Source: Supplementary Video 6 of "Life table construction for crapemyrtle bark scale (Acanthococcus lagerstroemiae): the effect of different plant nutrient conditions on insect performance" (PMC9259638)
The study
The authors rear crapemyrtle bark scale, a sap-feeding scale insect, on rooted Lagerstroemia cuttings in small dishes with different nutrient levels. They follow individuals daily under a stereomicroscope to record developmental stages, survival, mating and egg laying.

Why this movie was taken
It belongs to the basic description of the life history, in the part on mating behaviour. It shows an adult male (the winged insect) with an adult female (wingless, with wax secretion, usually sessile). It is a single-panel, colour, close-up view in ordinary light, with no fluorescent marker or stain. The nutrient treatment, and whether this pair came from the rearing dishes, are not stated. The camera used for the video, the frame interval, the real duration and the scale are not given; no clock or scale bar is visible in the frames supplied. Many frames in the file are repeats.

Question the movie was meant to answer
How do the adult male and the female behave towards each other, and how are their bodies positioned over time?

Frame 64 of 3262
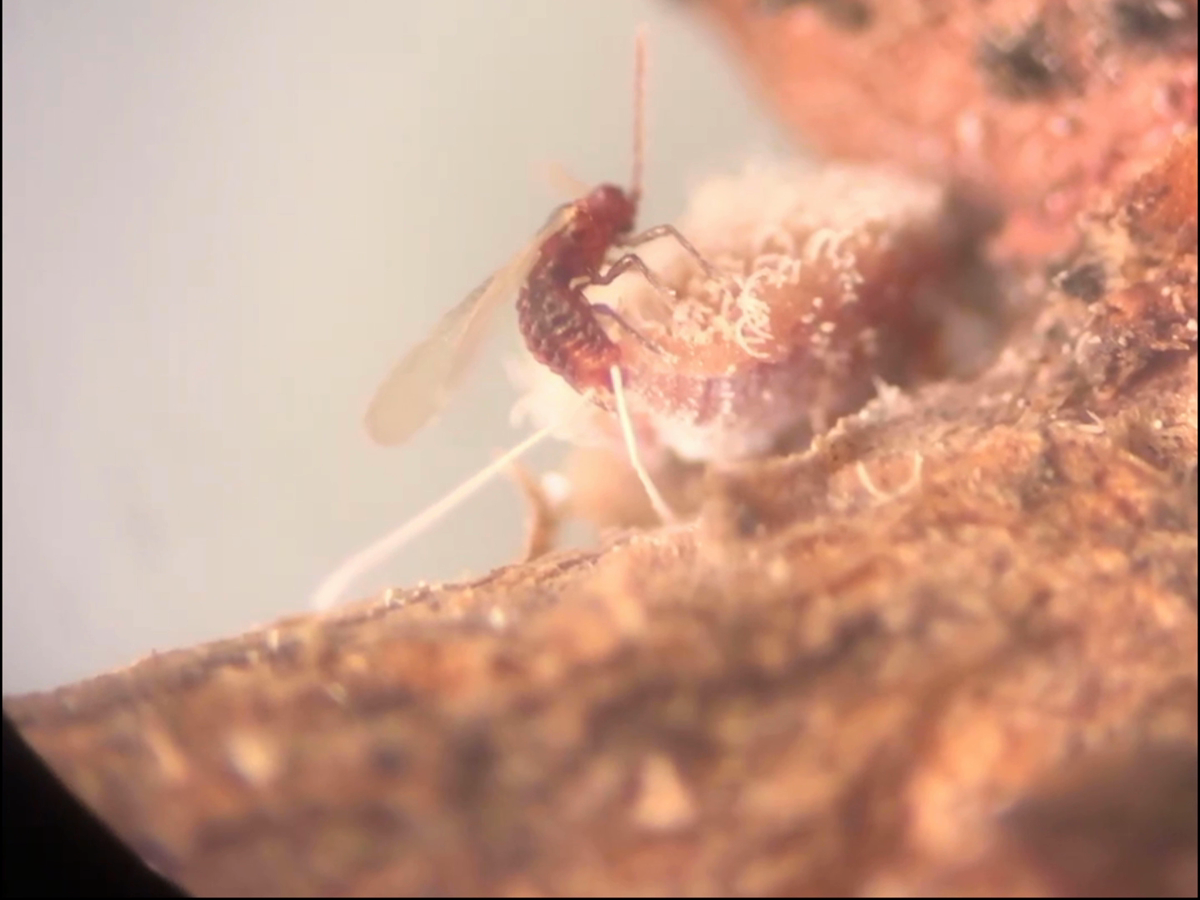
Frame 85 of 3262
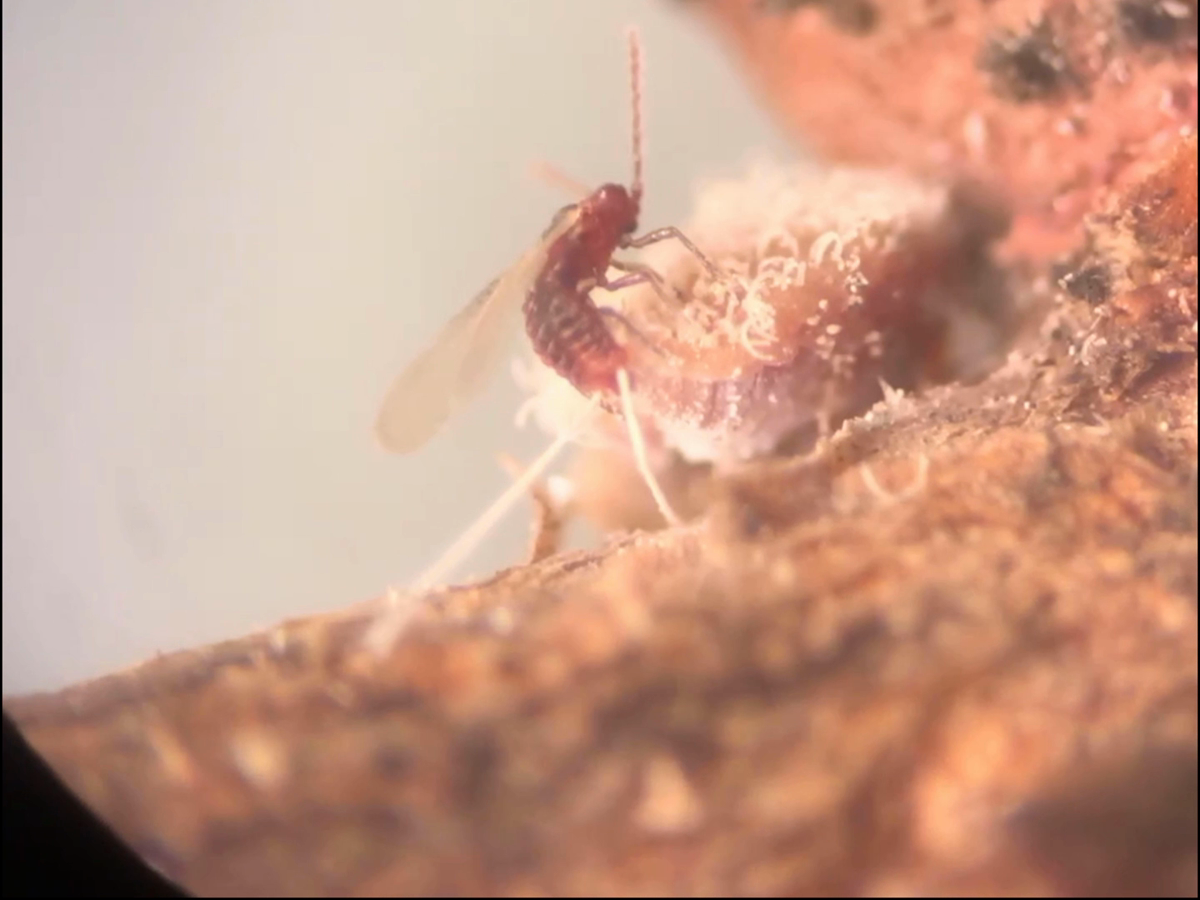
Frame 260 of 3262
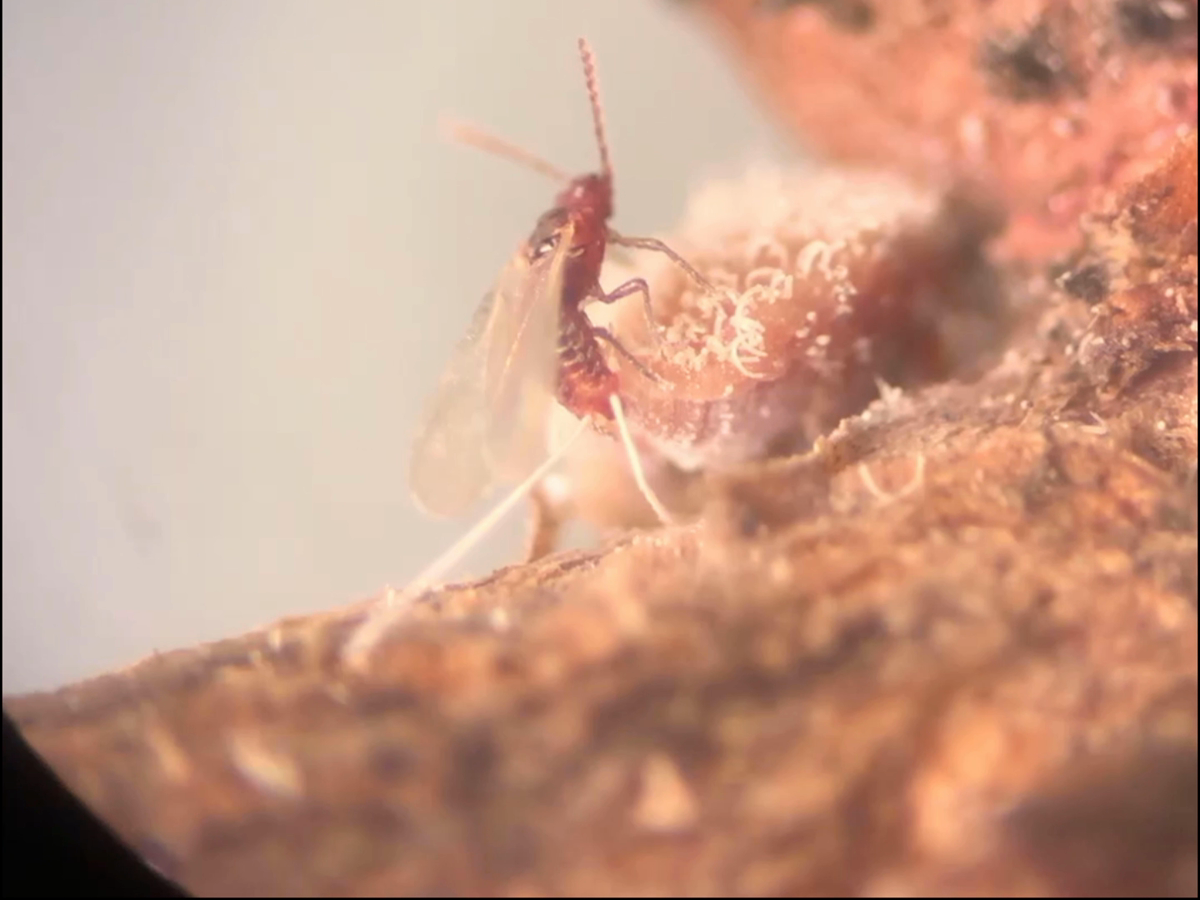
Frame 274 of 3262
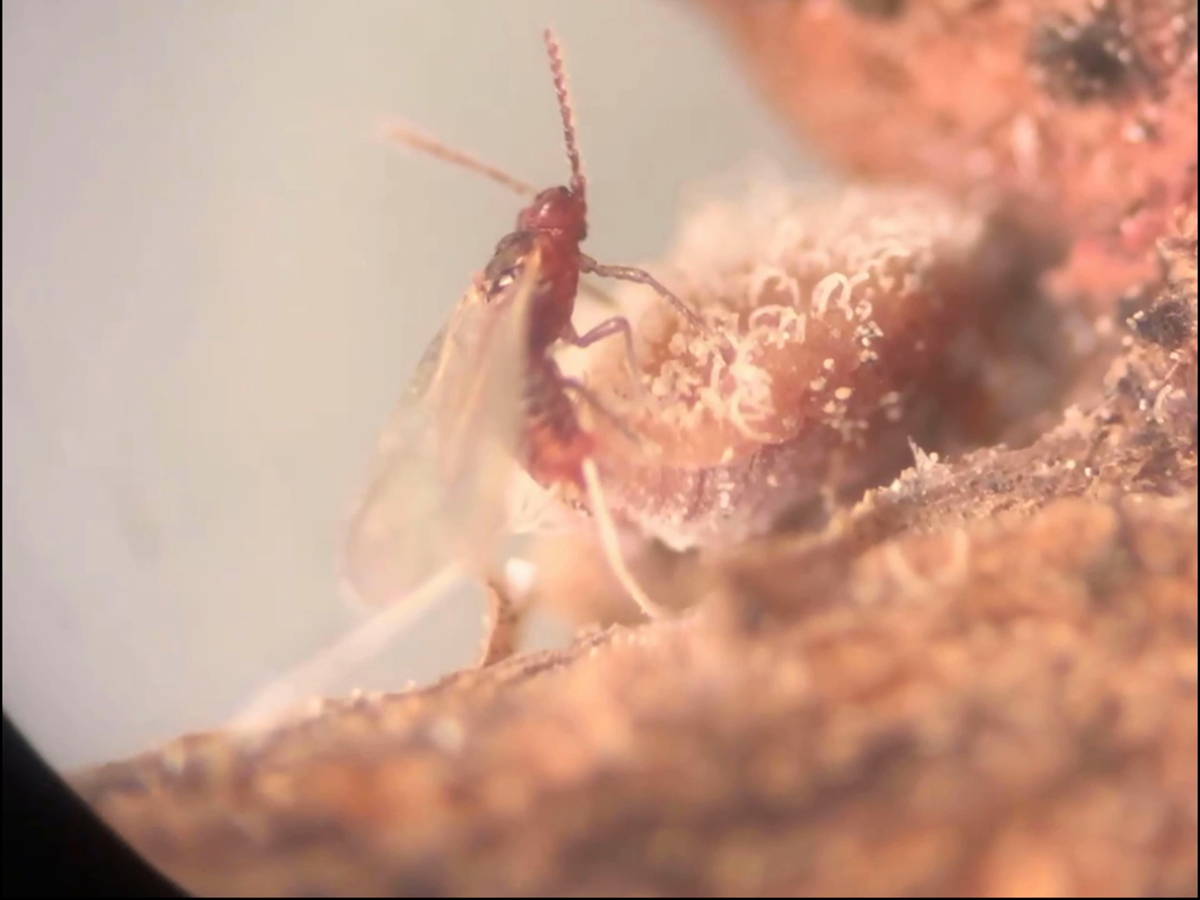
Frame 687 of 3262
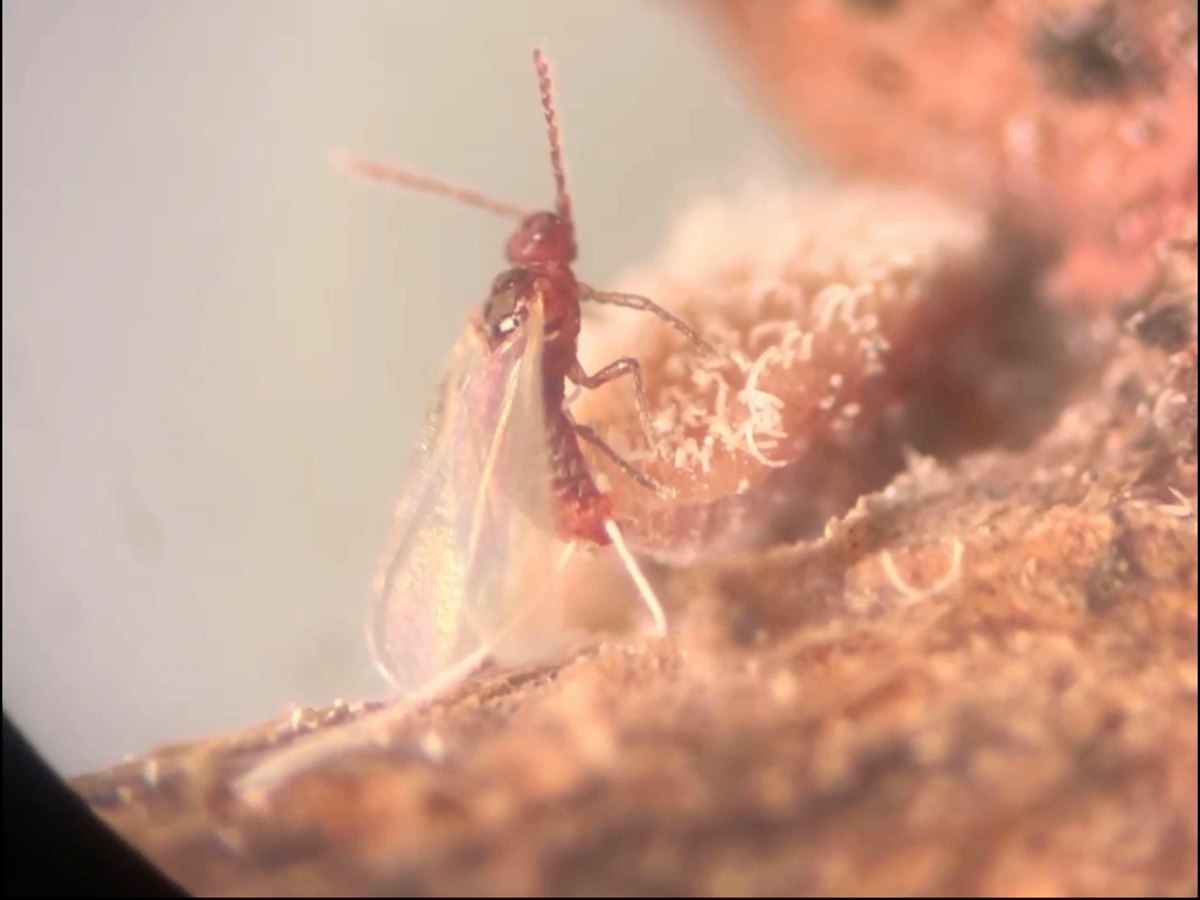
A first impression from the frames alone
The supposedly sessile female tilts her rear down in two stages while the male is mounted. Seen: her wax curls and pleated lower side sink relative to the bark, first in a quick step and later in a slow, decelerating descent. The male's tip goes with her and the bark stays put. The displacement is largest at the end he holds, so she appears to pivot about her far end. Known: a consenting female mealybug raises her abdomen. Inference: raising may open access and lowering may follow coupling, which would give the female an active part in mating. Passive tipping by his weight is the main alternative.

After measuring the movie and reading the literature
Female scale insect lowers her rear during mating
In the one filmed pair of crapemyrtle bark scale insects, the female's raised rear end sinks by roughly seven degrees while the male is mounted and stays down when he withdraws, but whether she lowers it herself or he pushes it down has not been tested.

What causes the movement cannot be tested here: there is one pair, no inert-weight control, no unmounted baseline, and the paper's other mating film stops before coupling. What follows is a measured posture change in 1 of 1 pairs.

Adult females of crapemyrtle bark scale are described as mostly sessile. At the start of this film a mounted male clings to a female whose rear stands off the bark, showing her pleated underside. That raised posture is known: the source paper says that a tapped female lifts and retracts her rear to accept the male, and a mealybug paper reports that a consenting female raises her abdomen.

I tracked her wax and underside against bark landmarks. Through frame 109, with the male curved under her, she moves little; most readings stay within 4 pixels, though strong defocus gave 5.7 in one patch. Between frames 109 and 121 the tracked parts of her body move sideways together by 16-19 pixels and slightly down, later than the first reader placed the step. She then sinks. Her underside is 21 pixels lower by frame 253, and after a zoom change another 25 pixels lower by frame 733, mostly before frame 445. Displacement is greatest at the male's end, giving rotations of about 3.1 and 4.5 degrees, although the motion is not perfectly rigid and the join between segments is not clean. Within later segments she changes by about 5 pixels or less. The observation is real, with corrected timing and a sideways first step.

Two facts favour the female ending her own lift. His weight was present before the step with little effect. When his tip comes out at frames 2281-2299 she shows no rebound beyond about 1 pixel to frame 2293. Several facts favour the male. He straightens and folds his wings down as she starts to sink. His tip descends about twice as far as her adjacent underside, and neither partner leads. He also remains on her after withdrawal, so the lack of rebound is weak evidence, and the last 2-4 pixels of settling happen while he walks off. I put active lowering at about 50 per cent and a push by the male at 35; both are inference.

The passages read, Figure 1 and the supplement text do not report the lowering; the picture of Figure S2 was not viewed. Lowering after a reported lift is an expected reversal, and the detailed mealybug mating paper was not reached. What remains new is a measured descent in one pair. Filming several pairs from the side from approach to departure, with an inert weight and early removal of the male, would decide the cause.

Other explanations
1. Male pushes or levers her down as he straightens and drives his tip under her, and she stays down because her body does not recoil or rests on bark (probability 0.35). For: simultaneous posture change, his tip sinks further, synchronous motion. Against: no rebound when the tip comes out, though this is weak because his body is still on her. 
2. Passive creep under his weight (0.08). For: decelerating descent in B. Against: about 109 mounted frames with little movement, then an abrupt sideways start. A change in how he bears on her at 109-121 would rescue it. 
3. Focus, zoom or parallax artefact (0.03). Against: bark steady to about 0.5 px at constant zoom from 325 to 733, graded displacement along her body. For a small part: defocus alone gave up to 5.7 px in one patch, so late changes of 2-5 px are not secure. 
4. Spontaneous movement unrelated to mating (0.04): no unmounted baseline.

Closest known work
PMC9259638 (source; passages, Fig. 1, supplement text): same species and film; reports the lift. Not found there: the lowering. 
PMC6780847 (opened, passages) is the nearest other paper: in the mealybug Pseudococcus calceolariae, citing Silva et al. 2013, the consenting female raises her abdomen after the male drums with his antennae. Same first half; different family; no lowering in the passages returned. 
What is left as new: a measured descent after the lift, in one pair. 
PMC3700894 (opened, passages): polyandry in Planococcus citri; nothing on posture in what was returned. 
PMC5198226 (opened, passages): describes females of this species as sessile; no mating posture returned. 
Silva et al. 2013 was not reached and may describe the return of the abdomen.

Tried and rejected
Focus and zoom as the cause of the two main descents: tested with bark landmarks and rejected. The first reader's step at 85-94: rejected as refocusing; the true step is at 109-121. His "male's tip goes with her": only partly right, as it sinks about twice as far in segment B. Lead-lag test: ran and did not identify a leader. Full landmark join across segments returned no output; the coarser one gave the zoom for A to B with an unexplained apparent rise of 3-9 px, and poor matches after frame 1459, so no single tilt curve is claimed. Late sinking (2335-2461) not relied on. Three searches for a described lowering found none, but they returned little scale-insect mating literature. 
Corrected from the first version: step sizes at 109-115; a check values there were single frames, not means; active lowering reduced from 0.65 to 0.5.

